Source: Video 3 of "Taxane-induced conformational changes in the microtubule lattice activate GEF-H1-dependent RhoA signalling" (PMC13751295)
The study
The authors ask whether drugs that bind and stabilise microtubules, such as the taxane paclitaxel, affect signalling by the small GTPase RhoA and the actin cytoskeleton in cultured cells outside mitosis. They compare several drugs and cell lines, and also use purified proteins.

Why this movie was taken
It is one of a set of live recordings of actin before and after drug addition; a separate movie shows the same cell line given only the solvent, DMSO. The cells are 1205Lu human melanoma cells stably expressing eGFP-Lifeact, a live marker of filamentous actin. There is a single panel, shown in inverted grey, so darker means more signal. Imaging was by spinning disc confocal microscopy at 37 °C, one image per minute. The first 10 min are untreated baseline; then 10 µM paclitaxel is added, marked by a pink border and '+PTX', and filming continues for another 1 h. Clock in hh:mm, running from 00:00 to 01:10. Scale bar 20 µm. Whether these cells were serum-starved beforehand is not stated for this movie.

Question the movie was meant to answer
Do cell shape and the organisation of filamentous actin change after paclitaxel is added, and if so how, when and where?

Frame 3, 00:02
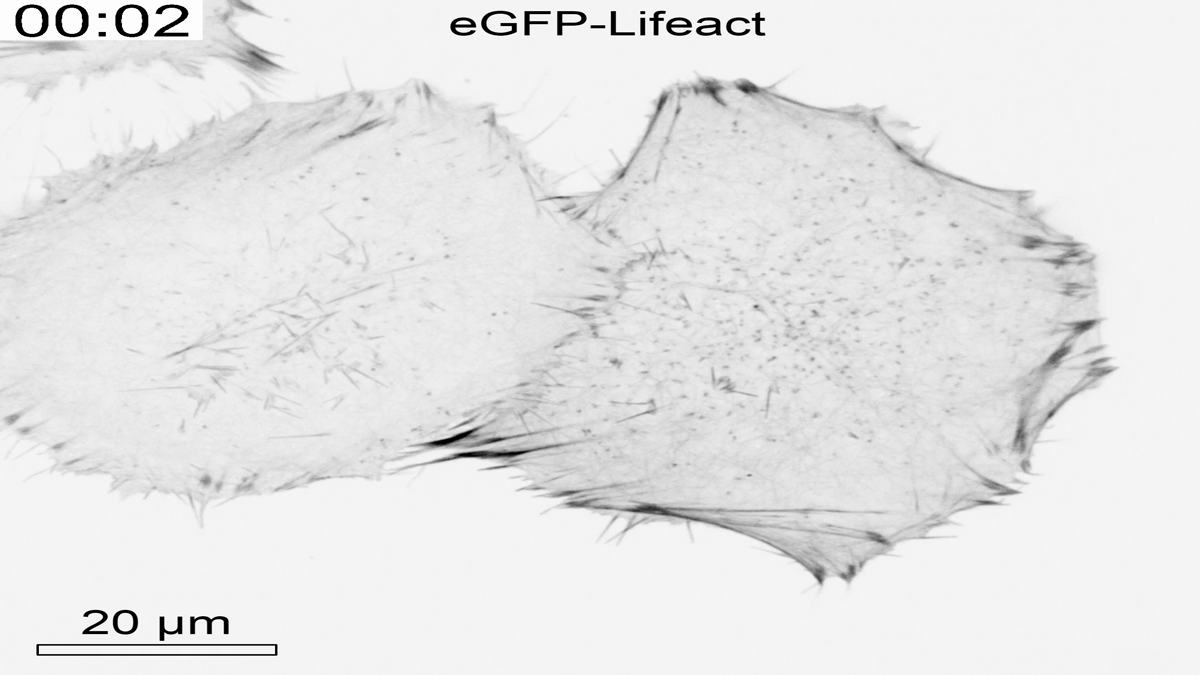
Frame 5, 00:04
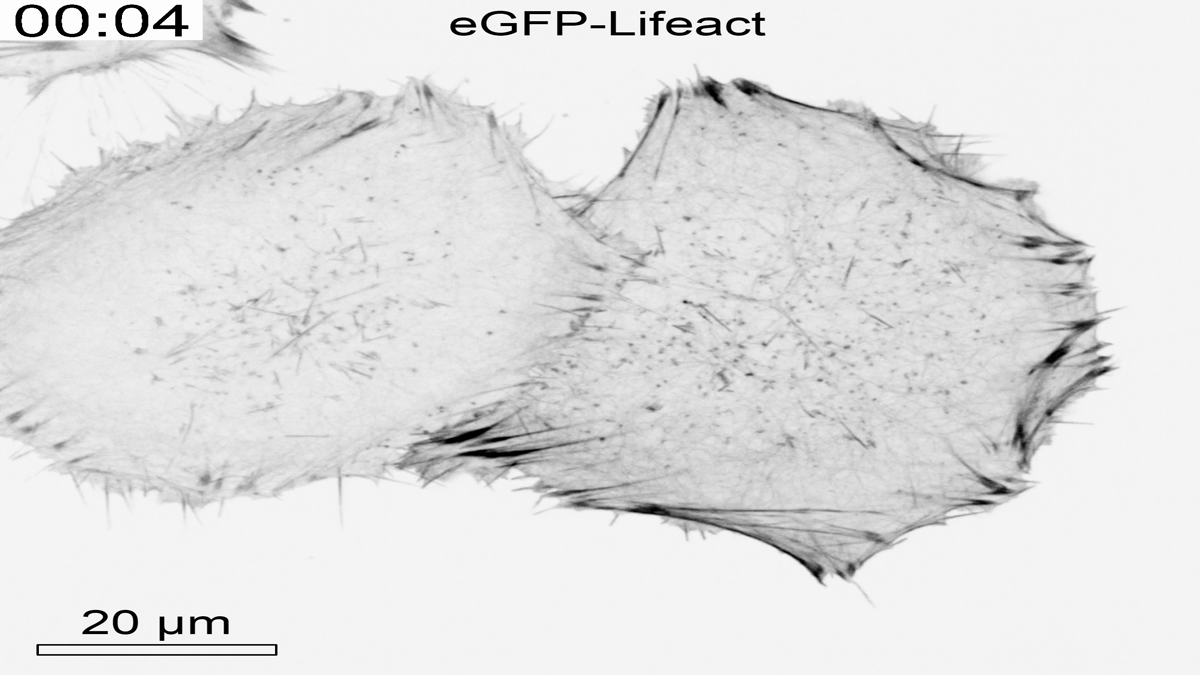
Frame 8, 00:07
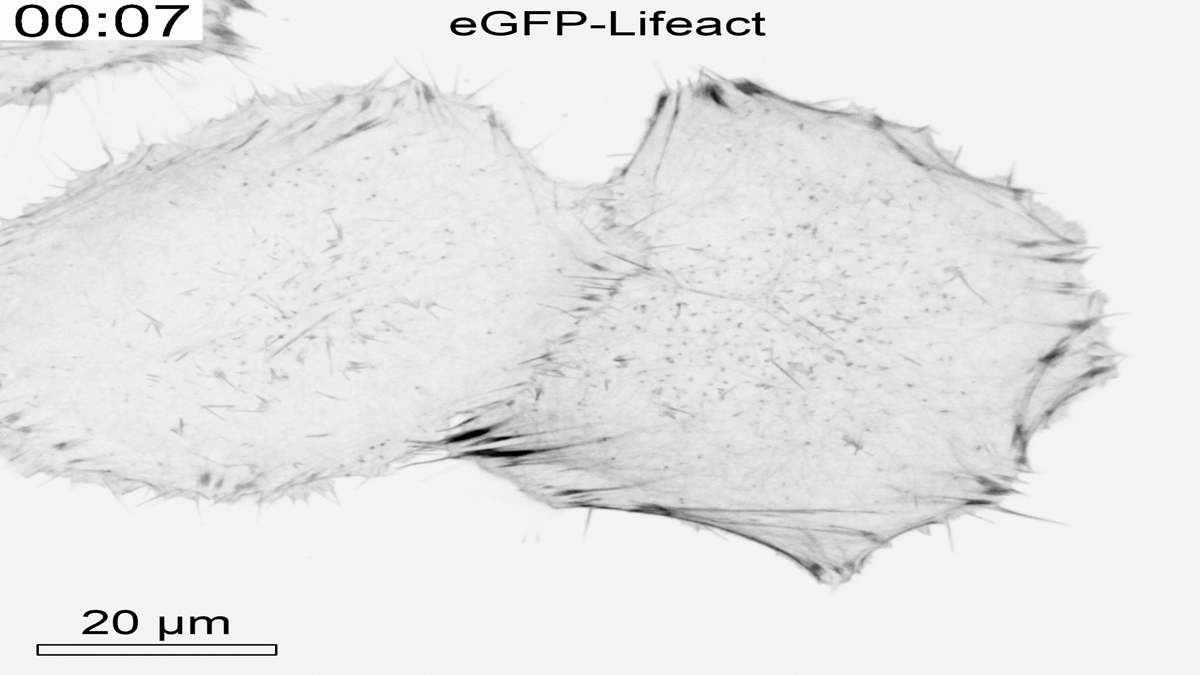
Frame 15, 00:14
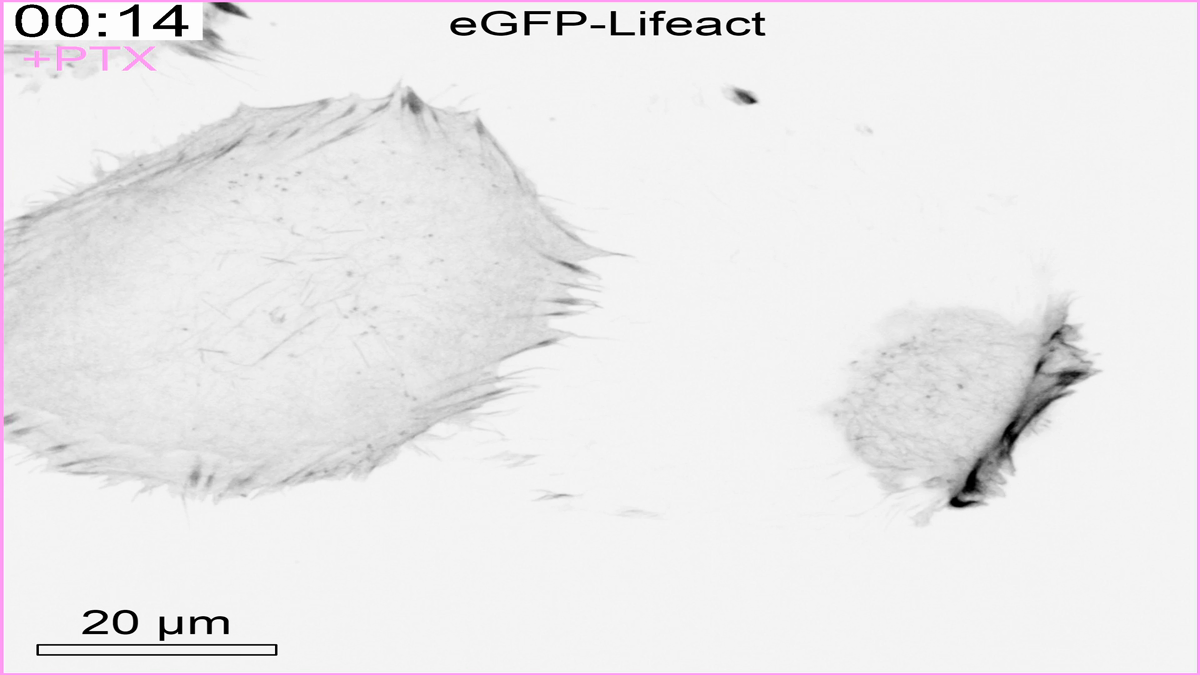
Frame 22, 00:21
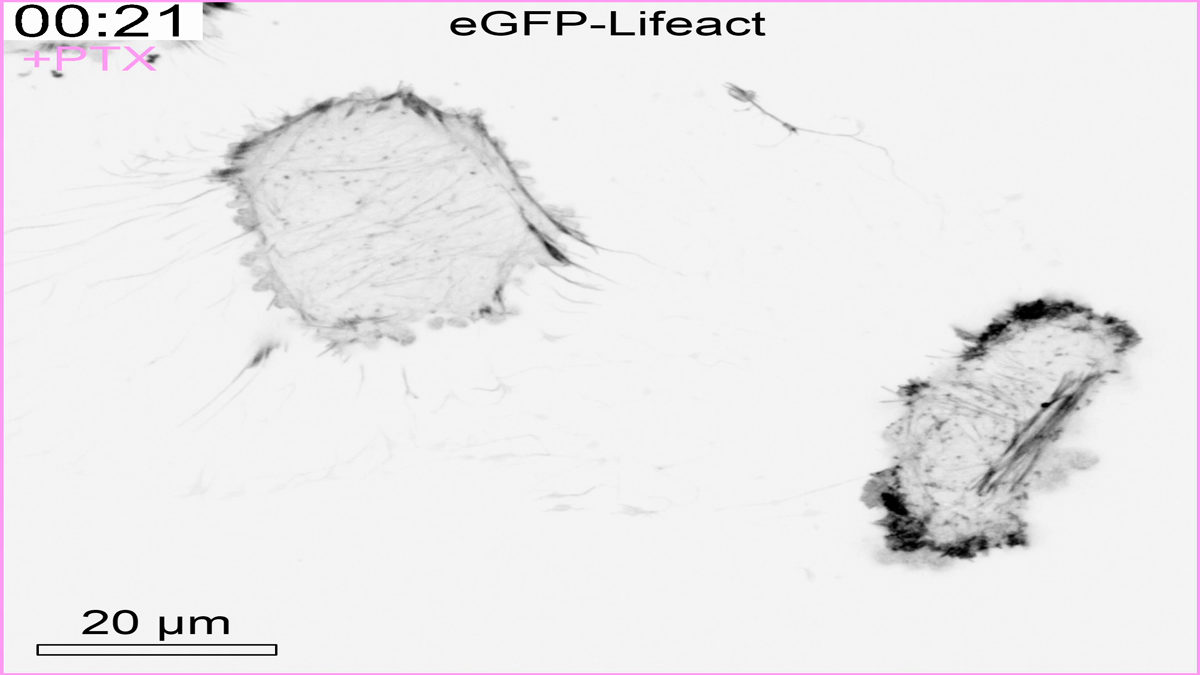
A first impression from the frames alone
Interior actin puncta are lost within 2-3 minutes of drug, before any contraction. Seen: the dense field of puncta present through 00:10 is sparse at 00:12 in the right-hand cell, while rods and fine meshwork are still resolved and the outline is still spread. The left-hand cell also looks smoother by 00:14, before its own contraction. Known: some Lifeact puncta in cultured cells are actin at endocytic sites, which respond to membrane tension and actin supply. Inference: this may be the earliest drug-linked change here, perhaps a tension rise, an actin monomer shift or altered endocytosis preceding the tear. A small field and focus shift at addition could contribute, although the rods stay visible.

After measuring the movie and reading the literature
Actin dots thin out as paclitaxel contraction begins
In one recording, both measured melanoma cells (2 of 2, neighbours) lost about 40 to 60 percent of their interior actin dots in the first three frames after paclitaxel, as their margins began to pull in; solvent-treated cells of the same line (one field) lost at most about 20 percent, and a small change of focus is not ruled out.

What is missing comes first: this is one field, one plane and one image per minute, with no Rho sensor, dot marker, inhibitor or z-stack. Cause and strict order cannot be tested.

Before drug, both measured melanoma cells carry many small, fast-changing actin dots in the interior, with rods and a fine mesh. After paclitaxel the dots thin out in both (2 of 2 cells). The right cell goes from 269 at 00:10 to 187, 121 and 108; its baseline is 243 +/- 21. The left goes from 201 to 193, 133 and 112; its baseline is 176 +/- 17. The right-cell loss holds between frames of equal brightness. Rods keep their width, which a blur strong enough to halve the dots would not allow.

Several results count against a clean reading. A cruder low-threshold count shows no loss in the left cell. Fine-detail measures decline along with the dots, and the field shifts 1.5 µm at addition, so a small axial step remains possible. The 1205Lu DMSO field does not halve, but dips up to 21% before recovering. Spot counts in an HT1080 DMSO movie fall 30-40% at addition, with dimming. Neither of the two other paclitaxel actin movies shows the loss, though neither resolves a comparable dot field in time.

The claim that loss precedes contraction is not supported. Right-cell area is about 2% down at 00:12 and 5% down at 00:13, when the cell contact is opening, before collapse at 00:14. Only the partial drop at 00:11, in one of two cells, comes without retraction.

The most likely account, at about 45%, is real loss of short-lived cortical dots as the cortex tenses. The source paper reports GEF-H1 release within a minute in U2OS cells and RhoA activation in HT1080, which would fit, but it was not shown in these cells. The return of dot density in contracted cells does not fit a simple Rho model. Focus change is the main rival, at about 30%.

I found no mention of dots in the source text; no figure files were available, and most peer-review pages were unread. The nearest paper opened reports paclitaxel-driven GEF-H1 release and contraction; another links Rho signalling to fewer invadopodial actin dots. What is left as new is the fast thinning of dots in two cells. A z-stack every 5-10 s with cortactin or clathrin, DMSO, ROCK inhibitor and GEF-H1 knockout would decide it.

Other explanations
1) Small axial focus step at addition, about 30%. For: field shift at frame 12, fine-detail decline, drop in HT1080 DMSO spot count with dimming, single plane. Against: rod widths unchanged, adhesions and filopodia still sharp, 1205Lu DMSO shifts but does not halve, loss progresses over three frames, microscopes had perfect focus. Lateral blur alone is excluded; a z-step is not.
2) Membrane-tension effect on endocytic actin, about 8%. For: dot size and turnover. Against: abstracts PMC12956820 and PMC7041948 describe actin adapting to load, which would not predict loss; no marker.
3) Geometry (dots are ends of microvilli or oblique filopodia laid flat), about 8%. For: rods conspicuous at frames 13-14. Against: rod number does not rise and rod length is within baseline.
4) Actin monomer shift to other structures, about 4%. For: timing. Against: no rise in rods or in mesh measure.
5) Display scaling, bleaching or chance, about 5%. For: brightness wanders; low-threshold left count does not fall. Against: brightness-matched frames and 11-frame baseline.

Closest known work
NEAREST: PMC13559774 (Mol Oncol 2026; opened by keyword): paclitaxel releases GEF-H1 and drives RhoA/ROCK/NM2-dependent contraction in cancer cells. Same trigger and contraction; no passage returned for puncta, dots, podosomes or invadopodia. What is left as new: only the minute-scale thinning of interior actin dots at contraction onset, in 2 cells.
PMC4695156 (opened by keyword): Rho signalling suppresses invadopodial F-actin dots in carcinoma cells, rescued by C3 or Y27632. Same principle if the dots respond to Rho; differs in trigger, line, and fixed hours-scale readout.
PMC5708734 (opened by keyword): Lifeact actin-pl-clusters in NRK ventral cortex, Arp2/3-dependent, moved by myosin II. Possible identity of the dots; no drug-induced loss through Rho in passages read.
PMC10834693 (opening only) GEF-H1/RhoA in osteoclast podosomes; PMC11217342 (abstract only) microtubule-controlled contractility at adhesions.
Recalled, not found or tested: Rafiq et al. 2019, GEF-H1/myosin IIA-driven podosome disassembly.

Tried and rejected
Fixed-threshold counts alone follow frame brightness, replaced by normalised and brightness-matched counts. Low-threshold relative count loses contrast between dots and background texture; kept in the report because its left-cell result is negative. Lateral-blur simulation cannot halve dots while keeping rods narrow, but does not model a z-step. High-frequency and mesh measures mix signal with camera noise; they fall, and are reported as evidence against. Cross-line counts mix filaments and noise. Late recovery (right cell 22-24 per 100 µm² at 01:05-01:10, after 12.9-18 at 00:51-01:03) is confounded by shape.

